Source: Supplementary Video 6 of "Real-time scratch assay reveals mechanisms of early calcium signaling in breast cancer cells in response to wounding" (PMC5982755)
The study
The authors drag a blunt, fire-polished glass pipette across confluent cell monolayers while imaging on a confocal microscope. They follow intracellular calcium during and after the wound and test which calcium sources and extracellular signals matter.

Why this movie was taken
It is the calcium removal and restoration experiment. Human breast cancer MCF-7 cells are loaded with Fluo-4 (green, brighter when cytosolic calcium rises) and placed in calcium-free medium with EGTA, which depletes external calcium. The pipette is moved along the X direction (horizontally) to scratch the monolayer soon after imaging starts. From about 200 s (3.3 min) to 5.3 min the medium is exchanged for one containing calcium. Single panel, 10x objective, 4 s per frame, about 30 min; the clock reads minutes:seconds although labelled "sec". Scale bar 200 µm; about 2.5 µm per pixel.

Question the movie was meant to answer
How does calcium behave in scratched cells without external calcium, does it change when external calcium is returned, and if so, where?

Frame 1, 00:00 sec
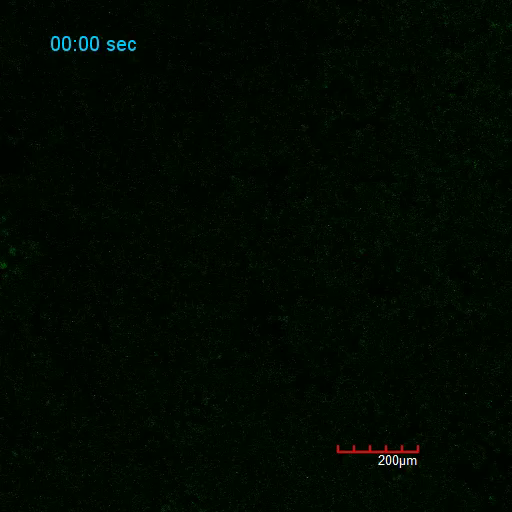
The MCF-7 monolayer is at rest, its cells holding cytosolic calcium so low that Fluo-4 barely registers them: the sheet is almost uniformly dark, and even in the close-up the cell outlines hardly rise above noise. Epithelial cells like these normally keep cytosolic calcium near 100 nM, about ten-thousandfold below the outside, by pumping it out across the plasma membrane (PMCA) and into the endoplasmic reticulum (SERCA). A wound can raise it by two routes: entry through torn membrane or open channels, and release from the ER through IP3 receptors, often triggered in neighbours by ATP spilling from damaged cells or by messengers crossing gap junctions.

EGTA has removed the first route, so any rise after the scratch should come mainly from stores. Returning calcium later will show whether entry pathways stand open, such as store-operated channels or unrepaired membrane, and whether only wound-edge cells have them. EGTA may also loosen cadherin junctions and slowly drain the ER.

No wound is visible yet. Only a small cluster of cells at one margin of the field has raised calcium; they may have been touched by the pipette or be unhealthy, but this frame cannot tell which.

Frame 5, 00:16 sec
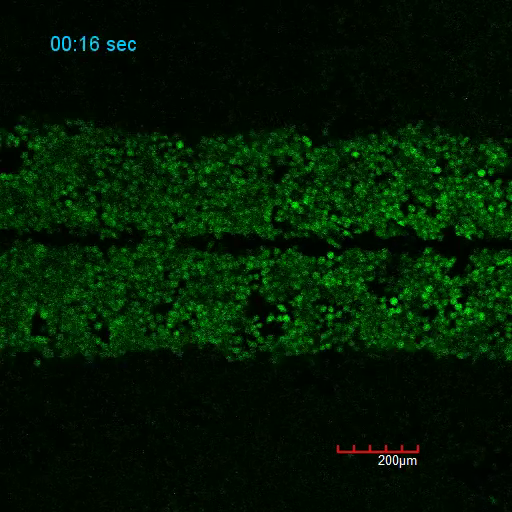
The scratch has set off a calcium wave that spreads from the wound through cells the pipette never touched, and with external calcium chelated, ER release is its most likely source. At 4 s Fluo-4 lights a band on both sides of the narrow wound, tapering toward one end as expected if the pipette had just passed. The bright cluster at the opposite margin lies on the wound line, so pipette contact now best explains it.

The front then advances almost symmetrically, from about 80-90 to 280-290 µm per side by 16 s, slowing from roughly 20 to 14 µm/s. Distance squared grows nearly in step with time, as expected for a messenger spreading from the wound and tripping each cell at a threshold, so relay from cell to cell is not required, though it could help. ATP leaking from damaged cells and acting on P2Y receptors to make IP3 is a good candidate; gap junctions are not excluded.

Cells behind the front stay high, while those ahead remain at rest. Dark patches may be cell-free or unresponsive, yet the wave continues beyond them.

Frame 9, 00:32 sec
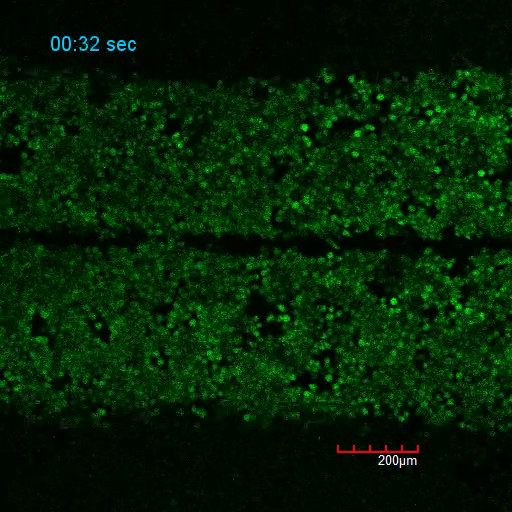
The calcium wave keeps recruiting resting cells, but it is losing speed, as expected if the wound's messenger is being diluted. Fluo-4 now lights cells about 410-460 µm from the wound, up from about 280 µm. That averages 8-10 µm/s, against roughly 17 over the first 12 s, with the last steps among the slowest. Diffusion of a messenger from a concentrated release at the wound could largely account for this, though relay by responding cells may still contribute.

Small groups of cells across dark gaps also light up ahead of the continuous front, favouring an extracellular messenger such as ATP, although dim cells could bridge those gaps.

Behind the front, cells nearer the wound dim modestly, by about a tenth of their rise, and remain well above rest. SERCA and PMCA are probably beginning to outpace ER release, with little entry to sustain the signal in EGTA. The wound itself has not visibly narrowed.

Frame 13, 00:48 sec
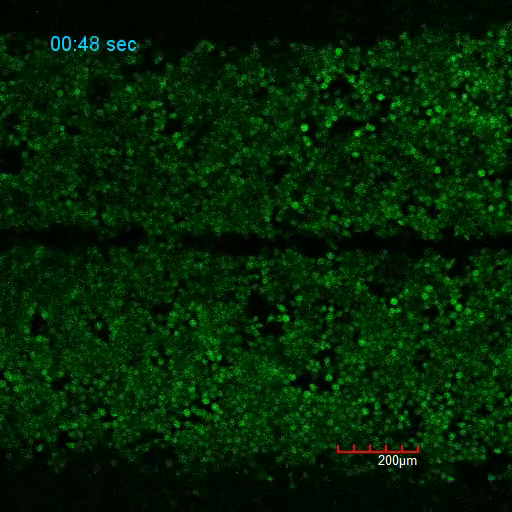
The calcium wave is still spreading but keeps slowing, and the growth of its reach now looks diffusive. Fluo-4 lights cells roughly 500-570 µm from the wound, about 90-130 µm farther per side than at 32 s, or 6-8 µm/s. Since 16 s, distance squared has grown roughly in proportion to time, as expected if a messenger released at the wound spreads outward and each cell fires when its concentration crosses a threshold. ATP is small enough and potent enough to reach this far, though weak regeneration by responding cells remains possible. The front is ragged, with scattered cells responding ahead of it, so sensitivity probably varies between cells.

Calcium is falling first where it rose first: cells nearer the wound have dimmed further, while recently recruited cells are brighter. Without external calcium, wound-edge cells show no lasting excess, arguing for a transient store release. Some rounded cells bordering gaps stay bright, perhaps because they clear calcium slowly or simply hold more dye.

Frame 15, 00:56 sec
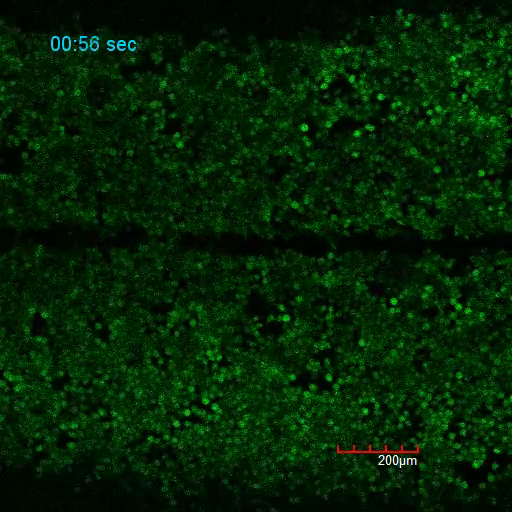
The calcium wave is reaching cells near the edge of the imaged sheet and is still slowing, as expected for a messenger thinning out as it spreads from the wound. Fluo-4 now lights cells roughly 510-640 µm away. The front gains about 40-50 µm in 8 s (5-6 µm/s) on one side and at the leading end of the other, but only 10-15 µm along the rest of that other side, so its reach is becoming uneven. A diffusing messenger still fits, although weak ATP release by responding cells cannot be excluded.

The front leads on both sides of the same end of the wound. This is the end the pipette reached last, since the first band of the wave tapered toward it, so a head start cannot explain the lead. More injured cells there, releasing more ATP, is the likelier reason; the matching lead on both sides makes a local difference in cell sensitivity less likely.

Cells within about 200 µm of the wound dim slightly further as clearance outpaces release, while the outer zone stays brighter. The same rounded cells beside gaps remain bright, so their signal outlasts the passing front. The wound has not narrowed.

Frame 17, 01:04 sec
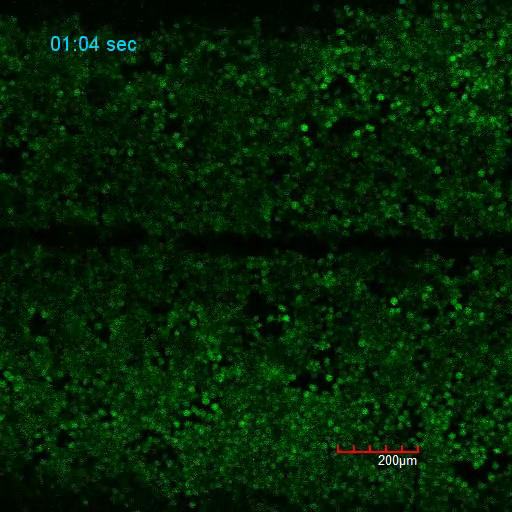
Calcium recovery is now overtaking recruitment. The wave still reaches resting cells at the outskirts, where Fluo-4 marks the front roughly 25-45 µm farther out in 8 s (3-5 µm/s). At the leading end it has reached the limit of the field on both sides, so its final range can no longer be measured there. This slow creep is still compatible with a spreading, diluting messenger.

Behind the front, the zone of falling calcium widens outward from the wound: cells 100-300 µm away dim further, while more distant cells remain brighter. Recovery therefore broadly follows the order of activation, as expected if each cell empties a limited ER store and SERCA and PMCA then clear it.

The size of the response also varies. On one side of the wound, cells toward the leading end stay brighter despite responding earlier, because they rose about a third higher than cells at the same distance elsewhere; as a share of their peak they have fallen just as far. A stronger ATP dose or fuller stores there could do this, although uneven dye loading could contribute. Wound-edge cells still show no sustained elevation, and the gap has not visibly narrowed.

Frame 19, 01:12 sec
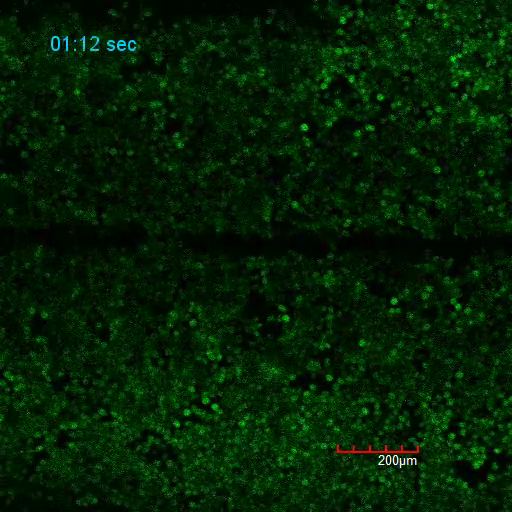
Calcium clearance now dominates across the sheet, with cells beside the wound moving closest to their resting level. Fluo-4 fades over these 8 s throughout the first 200-300 µm on both sides, while outer cells stay brighter. The margins look less distinct because edge cells have dimmed, not because the gap has moved.

These cells have spent roughly a minute returning toward rest and still show no sustained plateau, as expected for store release without entry. In EGTA, calcium pumped out by PMCA cannot return, so SERCA can refill the ER only partly. Depleted stores would probably activate STIM1 and open Orai channels, an entry route unseen until calcium is restored.

The front barely creeps outward, perhaps another 15-30 µm where it is still in view. Cells near the leading end on one side remain bright because they rose higher, while falling in proportion with the others at their distance. Some rounded cells beside gaps also stay bright and may be clearing more slowly.

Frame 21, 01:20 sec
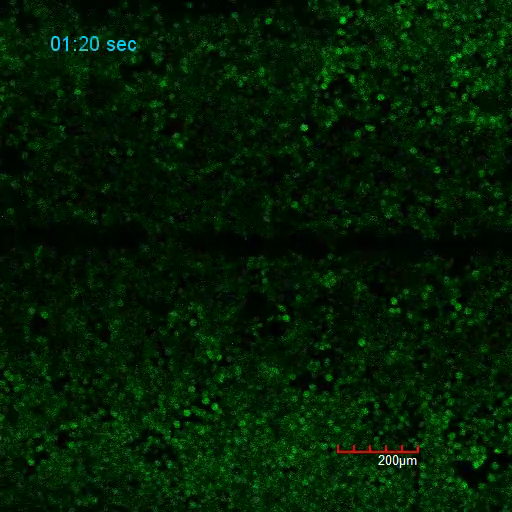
Calcium clearance keeps moving outward through the sheet, and recruitment is now confined mostly to a few cells at its margins. Fluo-4 fades further across roughly the first 300 µm on both sides of the wound, while cells beyond that on one side remain distinctly brighter. This continues the sequence of first to rise, first to fall, and there is no sign of a second release or a sustained rise at the wound edge.

Several rounded cells beside gaps also dim modestly while still outshining their neighbours. That favours slow clearance, perhaps with extra dye or thickness, over a permanently raised calcium level. Cells near the leading end on one side also outshine the rest, but they lose the same share of their peak as cells at that distance elsewhere, so they are larger responders and not slower ones.

At the outskirts away from the leading end, a few previously dim cells brighten, so the messenger probably still exceeds threshold there for the more sensitive cells. The gap has not visibly narrowed.

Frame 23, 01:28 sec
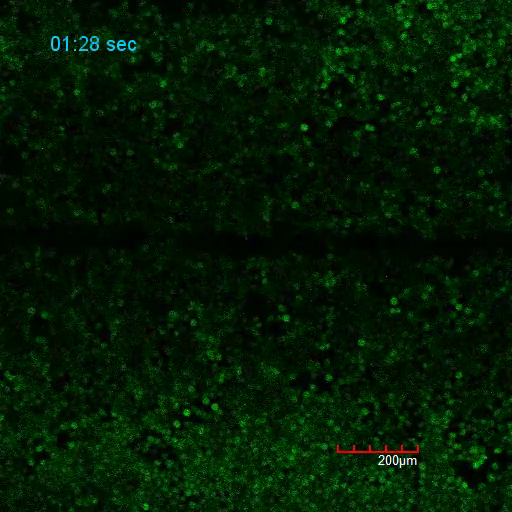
The sheet is still clearing calcium, with no new release and no sign of the wound edge re-firing. Fluo-4 fades gradually over these 8 s, most clearly on one side, where the dim zone now extends about 300-350 µm from the wound and even cells somewhat beyond it begin to lose signal. The outermost cells remain brighter, so the decline still follows the order of activation; bleaching alone would not produce that moving pattern.

Recovery also differs between close neighbours. Among the rounded cells beside gaps, some fade while others a cell or two away stay bright. Such neighbours should see similar ATP, so this probably reflects differences in store content, pump activity or dye load. The bright region near the leading end is different: its cells fade in proportion with others at their distance, so it still shows their larger initial rise.

Recruitment is nearly over, with at most faint brightening at the far margin away from the leading end. The wound's width is unchanged.

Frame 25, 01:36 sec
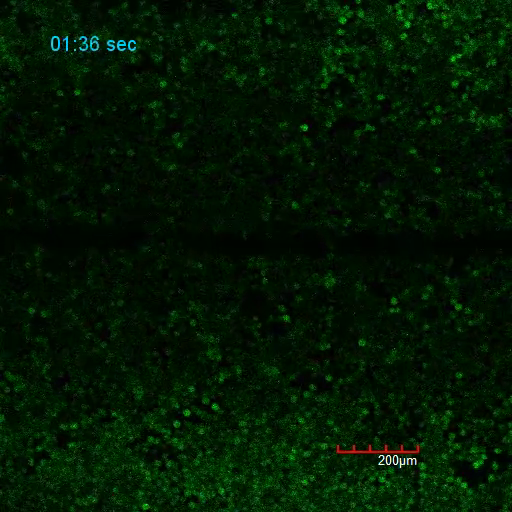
The sheet keeps clearing calcium, and the recovering zone has crept a little farther from the wound. Fluo-4 fades gradually over these 8 s in cells roughly 300-400 µm away, and the outermost cells on one side are starting to dim. On the other side the outermost cells, the last to be recruited, are only now at their peak, with release and removal about balanced. Cells nearest the wound still have about a fifth of their rise left to clear.

No cell clearly fires again. Keratinocyte sheets can show repeated calcium spikes (PMC3640006), so a single rise and slow fall here suggests that stores are largely spent, receptors have desensitised, or ATP has been diluted or broken down; this frame cannot separate these.

Some rounded cells beside gaps still lag in recovery, while the bright cells near the leading end keep fading in step with others at their distance. The gap has not visibly narrowed.

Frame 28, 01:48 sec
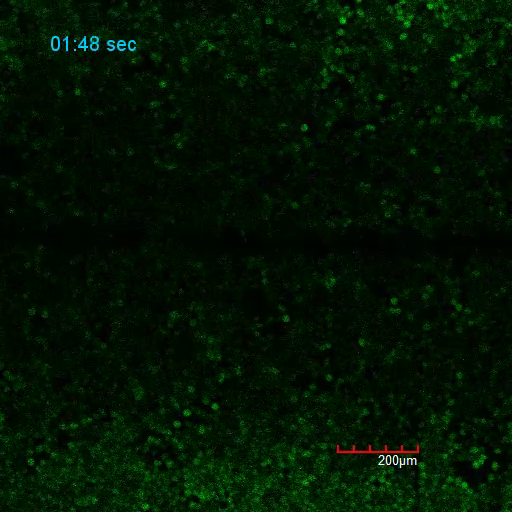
The whole sheet is still removing calcium, steadily and without new release. Over these 12 s Fluo-4 fades progressively in cells out to about 400 µm from the wound, and the last outermost cells have now passed their peak and dim a little too. The inside-to-outside gradient remains, so late responders are following the same decline with a delay.

Cells beside the wound also lose some of their remaining faint signal, from about a fifth to a seventh of their rise, so they are in a slow tail of recovery. Such a tail would fit pumps slowing as cytosolic calcium falls, perhaps against some residual ER leak.

A few rounded cells beside gaps barely fade while the flatter sheet around them darkens. Slow clearance or a higher dye load could explain this, and intensity alone cannot separate them. The wound is no narrower.

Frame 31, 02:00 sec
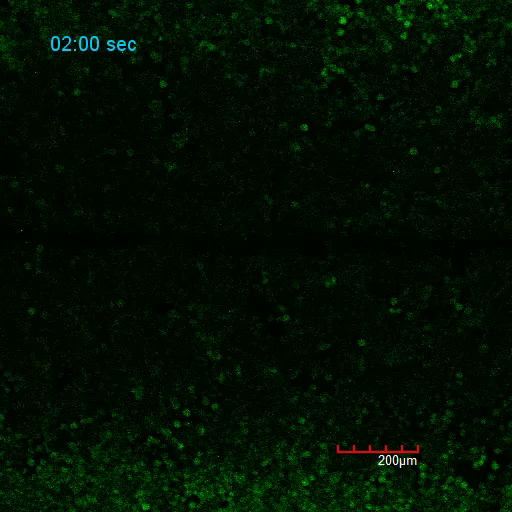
Most of the sheet within about 400 µm of the wound has now cleared much of its released calcium, leaving scattered slow cells standing out among neighbours nearly back at rest. Fluo-4 fades across this zone on both sides over 12 s, while cells beyond about 450 µm still hold more signal. The final 4 s look like a sharper drop, but image texture changes across the whole field then, so video encoding probably exaggerates it; I would not infer a sudden change in pumping.

Isolated bright cells persist even 100-250 µm from the wound and are not confined to gap borders. They still hold roughly a quarter of their own peak rise, against about a tenth in the sheet around them, so they really are clearing more slowly and dye load alone cannot explain them. Their position among recovered neighbours points to cell-to-cell differences in clearance or store content and not to ATP dose alone. The bright group near the leading end has fallen in proportion with others at its distance.

Wound-edge cells show no renewed rise, and the gap remains unchanged.

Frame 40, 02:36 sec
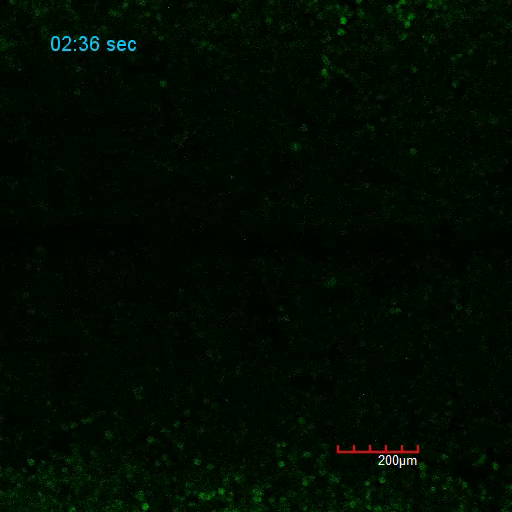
The sheet has now cleared most of its released calcium, and even the late responders are well into recovery. Over 36 s, Fluo-4 falls steadily to near background within about 450 µm of the wound, while residual signal retreats to cells beyond roughly 500 µm, including the strong responders near the leading end, which are also dimmer. No cell clearly fires again, so the messenger has probably been diluted or degraded, or cells can no longer respond to it.

Many of the isolated bright cells among recovered neighbours have also faded. Their calcium was therefore really elevated and slow to clear, though extra dye may have exaggerated their brightness.

Wound-edge cells stay low and are now so dim that the margins can hardly be traced. A near-resting baseline is thus forming before calcium returns, although low Fluo-4 cannot show whether the ER has refilled; in EGTA it probably remains partly depleted.

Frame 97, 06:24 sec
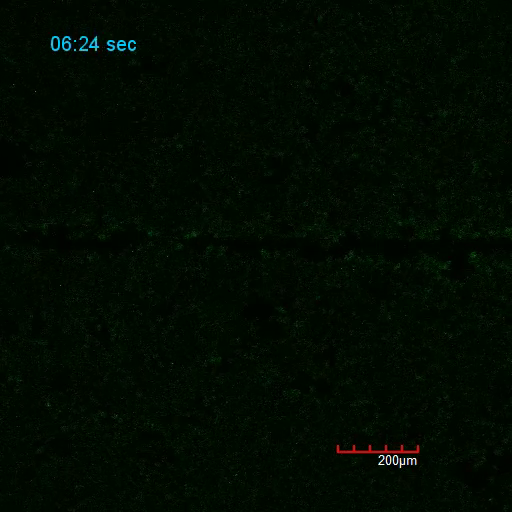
Restored external calcium raises calcium a little in the whole sheet and strongly in wound-edge cells. The late responders first finish clearing, and by 3:52 Fluo-4 is near background everywhere. From about 4:16, during the exchange, cells across the sheet brighten together, without a travelling front, to a low plateau by about 5:20 that holds at 6:24. It is only about 7% of the wave's peak rise, yet slightly above the signal before the scratch. Modest store-operated entry would fit, and it is small in MCF-7 cells (PMC10971901); restored resting influx is equally possible.

On top of this, scattered cells within about 45 µm of both margins flare, none at 4:12 and nearly twenty by 5:04. Many last about a minute and others take over, so the edge is still clearly raised at 6:24. A short bridge where the sheet stayed continuous across the wound line shows little excess.

In the study's EGTA movie without restoration the edge stays dark through these minutes, so the returned calcium is the likely cause. Small membrane injuries held open by EGTA, edge-specific channels, or exchange flow on exposed cells remain possible. The gap has not clearly narrowed.

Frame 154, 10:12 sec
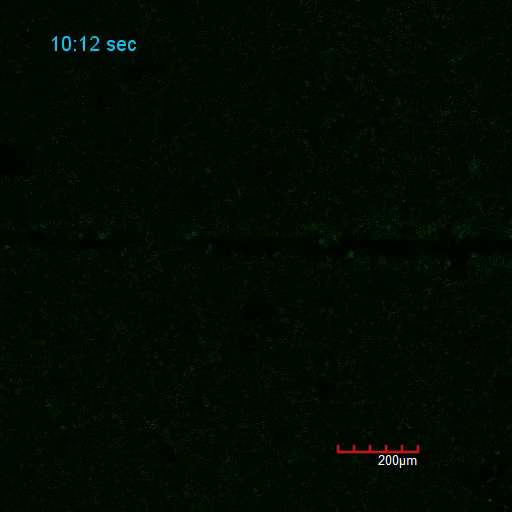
The wound-edge cells are slowly bringing calcium back down even though external calcium is now available, so on average their entry is falling or the pumps have caught up with it. Of about sixteen cells standing out in Fluo-4 at 6:24, roughly seven remain at 7:16 and six at 10:12, directly at the gap, and no wave spreads from them. The decline is not uniform: one edge cell flares at about 7:16-7:40, and another climbs until about 8:36 before slipping back.

Membrane resealing would explain the overall decline, with the persistent cells being more badly injured or slower to repair. Store-operated entry shutting off as the ER refills would also fit, so the decline alone cannot separate the two. The late flares suggest that entry channels or leaks can still open in a few edge cells.

Cells away from the wound keep most of their small, even rise, so calcium in the sheet settles at a level slightly above that in EGTA and is not returning to it within these minutes. The wound has not clearly narrowed, as expected for minutes rather than the hours migration usually needs.

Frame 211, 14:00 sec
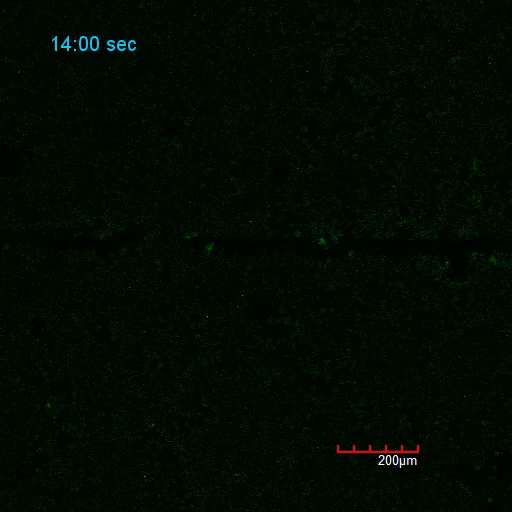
Calcium at the wound edge is now regulated cell by cell: a few edge cells rise again minutes after calcium was restored, while others fall. One cell that was dim at 10:12 is bright in Fluo-4 by 10:48, then stays raised for over three minutes. Another across the gap climbs around 12:00-13:20, and one or two more brighten later on the same margin as the first. Meanwhile, a cell that was among the brightest at 10:12 rises a little until about 12:00 and has then lost about half its signal by 14:00.

Resealing alone would not explain late new rises, though delayed membrane failure in damaged cells could. Channels opening intermittently, or local ATP from dying neighbours, are also possible. Rises lasting minutes suggest sustained entry or poor clearance rather than brief store spikes.

No wave spreads from these cells, and the sheet behind holds its low, even level apart from a few faint cells. The gap has not clearly narrowed.

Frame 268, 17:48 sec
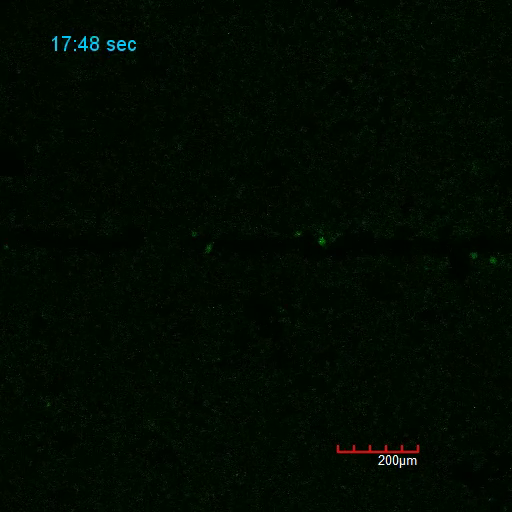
Calcium is still controlled cell by cell at the wound edge, with a small, shrinking set of cells rising and falling while the sheet behind stays near rest. On one margin, two neighbouring cells that were faint at 14:40 brighten in Fluo-4, one clearly by 15:52 and the other by 16:32. The first then dims somewhat by 17:48 while the second stays high. Across the gap, the long-active edge cell dims through 16:32-17:12, then becomes bright again at 17:48. Several other faint edge cells fade away.

Such fluctuation, more than twelve minutes after calcium returned, argues against original tears simply left open; in other cells, resealing with calcium usually takes seconds to minutes. Intermittent channel opening or repeated membrane failure in damaged cells fits better. The signals also look more compact, so these cells may be rounding up, which could concentrate dye and exaggerate their brightness.

The staggered rise of the two neighbours could reflect local signalling, but no wave follows. The gap has not clearly narrowed.

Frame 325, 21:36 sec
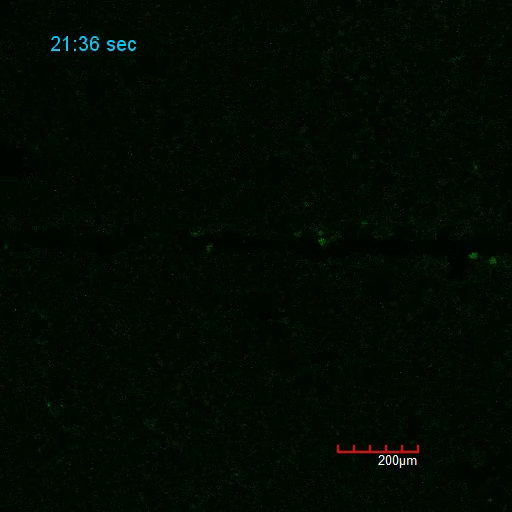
A small set of wound-edge cells still holds calcium high more than sixteen minutes after external calcium returned, while the sheet behind stays near rest. Of the two neighbours from my last note, the one that had dimmed regains strong Fluo-4 signal by about 20:20 and then keeps it, alongside its steadily bright partner. The long-active cell across the gap also stays high. On the same margin as the pair, another edge cell remains bright past 20:20, then fades by 21:36.

This recovery and loss in individual cells shows that calcium balance can still shift both ways, probably through changing entry or pumping, though intermittent membrane leak remains possible.

Late in the interval, faint signal appears right beside the long-active cell and extends next to another edge cell. Local ATP or gap-junction coupling could recruit such neighbours, but independent injury or spreading of the same cell cannot be excluded. No wave follows, and the gap has not clearly narrowed.

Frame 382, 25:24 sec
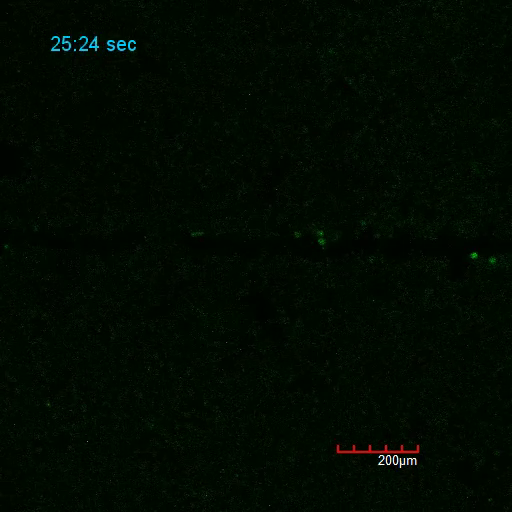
Calcium stays high in the same few wound-edge cells about twenty minutes after external calcium returned, while the sheet behind remains near rest. Both neighbours in the bright pair and the long-active cell across the gap keep strong Fluo-4 signal throughout, so in them calcium entry or leak probably balances removal at a raised level. Persistent injury is plausible, but their shape and signal alone cannot show whether they are dying.

On the pair's margin, the long-bright edge cell keeps fading until, by about 23:28, it is as dark as the empty gap and below resting cells in the sheet. It may have recovered, but loss of its dye through a failed membrane, or detachment, would fit at least as well. As it fades, a cell about 25 µm away at the margin brightens for roughly a minute, from about 22:05, then slowly declines; something released by the first cell could have triggered it, though chance timing is possible.

The signal beside the long-active cell now resolves as a separate compact spot, probably a neighbouring cell. It is clearer at 23:28 and 25:24 and fainter between, perhaps from intermittent entry. Its activity has not spread as a wave, so any local signalling is weak or short-ranged. The gap has not clearly narrowed.

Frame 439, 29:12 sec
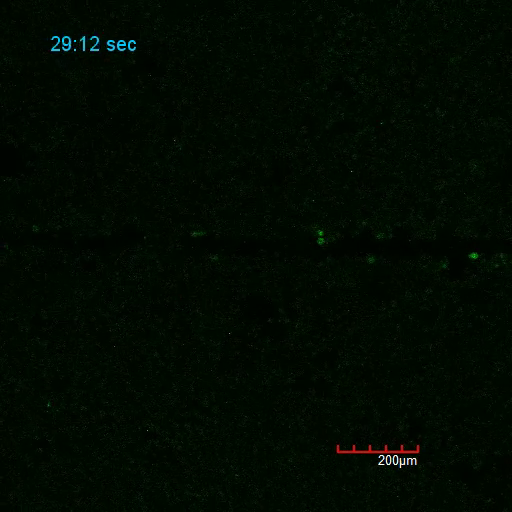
Wound-edge cells are still gaining and losing calcium control one by one, about 24 minutes after external calcium returned. In the bright pair, one cell keeps strong Fluo-4 signal, while its partner holds until about 26:50, has lost roughly half by 27:56 and is close to background only by about 29:12. A balance between entry and removal can therefore still fail or be corrected this late. Across the gap, another edge cell also fades, but the neighbour of the long-active cell strengthens until the two are similarly bright.

At about 27:56, two or three previously faint cells on the pair's margin brighten modestly, far enough apart that direct contact is unlikely to link them. Local ATP, intermittent channel opening or late membrane failure could each explain this.

No wave follows, and the sheet behind keeps only its low, even level. Restored calcium thus acts most strongly at the edge, consistent with an entry route set by local injury or exposure rather than by store depletion across the sheet, though whether it is channels or membrane leaks remains unresolved. The gap has not clearly narrowed.

